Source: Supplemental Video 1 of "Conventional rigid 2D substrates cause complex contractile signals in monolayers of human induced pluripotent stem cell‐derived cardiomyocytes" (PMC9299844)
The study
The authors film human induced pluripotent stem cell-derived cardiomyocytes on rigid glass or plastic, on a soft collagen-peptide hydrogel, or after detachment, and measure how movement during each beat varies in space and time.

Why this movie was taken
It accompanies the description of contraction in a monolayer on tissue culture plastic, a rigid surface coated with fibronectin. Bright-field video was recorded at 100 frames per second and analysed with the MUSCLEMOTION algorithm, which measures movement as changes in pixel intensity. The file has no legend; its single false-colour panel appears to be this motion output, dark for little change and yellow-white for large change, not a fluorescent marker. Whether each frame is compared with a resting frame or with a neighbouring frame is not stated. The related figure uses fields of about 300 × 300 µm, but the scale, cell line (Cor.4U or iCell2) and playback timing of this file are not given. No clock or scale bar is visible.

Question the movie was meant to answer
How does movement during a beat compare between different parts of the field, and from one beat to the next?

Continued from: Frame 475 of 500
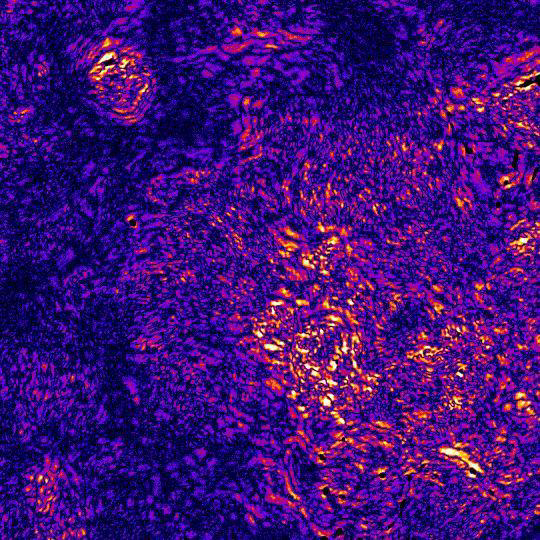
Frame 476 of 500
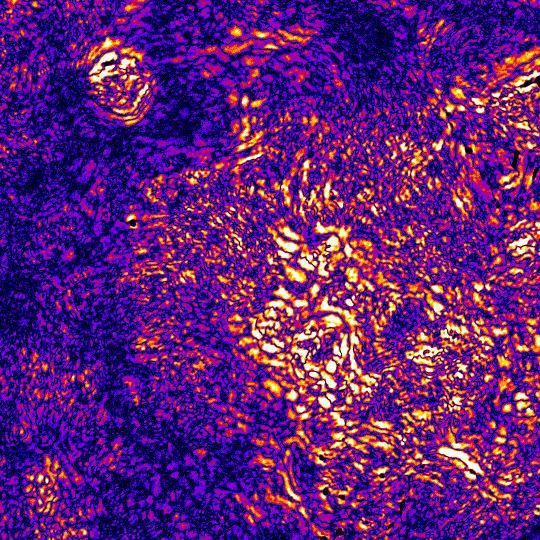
The fifth contraction is still building, most likely because calcium is still rising and more cross-bridges are pulling. Patches in the central and lower-right cells keep their places but widen and merge, many reaching the top of the display scale. Cells left of centre join along the same oblique upper limit, while those nearer the left border gain less and the pocket right of centre stays quiet. A fifth repeat of this sequence makes a chance pattern of recruitment very unlikely.

Streaks left of centre run roughly toward the centre, as do many just above it. An elongated structure sliding along its own length changes pixel intensity little, so these cells probably shift sideways as well. My earlier picture of central cells simply dragging neighbours inward may therefore be too simple: uneven pulls could add shear or slight rotation. Cell alignment alone is unlikely to set the streaks, because in the earlier beats their direction at these same sites turned as contraction gave way to relaxation. The map still shows an axis of movement rather than its direction, so rotation remains a guess.

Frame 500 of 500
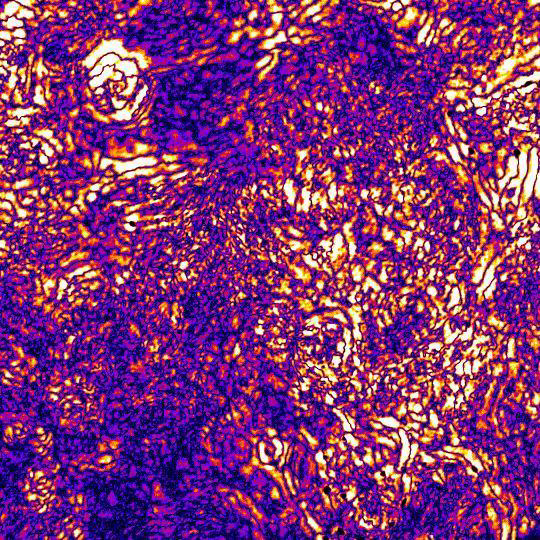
The fifth contraction continues to the end of the movie, and the pull on different cells shifts while the sheet stays contracted, probably because calcium remains raised but force and resistance do not peak together everywhere. Movement in the central cells is greatest around frame 480, falls to about half by 490 to 492, then largely returns by 498 and spreads to the right. Cells left of centre quiet without fully returning, while the upper-left cells strengthen as the centre fades and stay displaced.

The same dip and return came at the same stage of all four earlier beats. A map of frame-to-frame motion could produce two peaks, but the rounded structure holds a strong, nearly constant pattern throughout, which favours displacement from rest. The returning central pattern matches the early one when slid by about 1% of the field width toward the upper right, as expected if these cells swing through their resting position, roughly 90 to 120 ms after peaking if each frame is 10 ms, and out the other side. The signal never falls to its resting level, so they probably cross at slightly different moments or pass beside rest. Stronger, later force in neighbouring cells or different anchorage could drive this; the fifth relaxation is not recorded.

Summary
Stem cell-derived cardiomyocytes contract here as one electrically coupled sheet. Probably, each action potential crosses gap junctions, calcium lets myosin pull on actin, and calcium removal lets the sheet recoil. Fibronectin-coated plastic barely yields, so cells can move only where neighbours or attachments allow.

The monolayer began five beats, surging near frames 4, 121, 240, 357 and 475. These intervals of about 117 to 119 frames correspond to roughly 1.2 s, or 51 beats per minute, if each frame is 10 ms. Each surge involved nearly the whole sheet within a frame or two. Movement stayed high for about 35 to 40 frames in the four complete beats, with a shallow dip about 16 frames after onset, collapsed over the next 10 or so, and settled slowly until 80 to 95 frames after onset. The long plateau favours displacement from a resting reference. Most strongly moving structures returned close to rest each time; the upper-right border patch instead crept over the whole movie. The fifth beat was still contracting at frame 500.

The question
The movie answers this well for pattern and timing. Movement is clearly uneven: central and lower-right cells lead while much of the left lags (frames 4, 122, 240, 357, 475). The centre then dips and returns, upper-left cells gain slowly (132, 250, 368, 500) and the right border settles last. From beat to beat this map repeats closely: at matching times on the plateau, the spatial patterns correlate at 0.95 to 0.97 with the first beat and the mean signal differs by about 1 to 2%. Location within the field therefore matters far more than beat number. The movie cannot rank the strongest sites, because about a quarter of the central area nears the top of the display scale and optical contrast varies. Nor does it measure force.

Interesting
First, central cells lose about half their signal in mid-contraction and then regain it, in every beat (21, 137, 257, 374, 492). The second pattern looks like the first slid toward the upper right, and the streaks later turn by almost a right angle, so these cells probably swing through rest and return by a different path as neighbours pull them. I am fairly confident of the reversal, less of its cause; direction-resolved tracking with traction force microscopy on a deformable substrate would test it.

Second, upper-left cells, beyond a repeatable oblique limit, begin moving within a frame or two of the centre but take about 20 frames to approach full movement. Excitation in comparable sheets travels at about 0.2 m/s [PMC7511828], so this slow rise is probably mechanical, although slower local calcium release or force is possible. High-speed voltage or calcium imaging, then staining for connexin 43, sarcomeres and adhesions, would separate these.

Third, the resting sheet changes slowly beneath the beats. The upper-right border patch fell to about a third of its level before the second beat, the lower-left focus had faded by frame 473, and the lower-right one had strengthened. If the reference is fixed and late, the first two were moving toward it and the last away. Creep of cells or attachments, or drift of organelles or debris, is likely, though their identity is unknown. Raw bright-field review, organelle labels and filming while a myosin inhibitor stops beating would help.

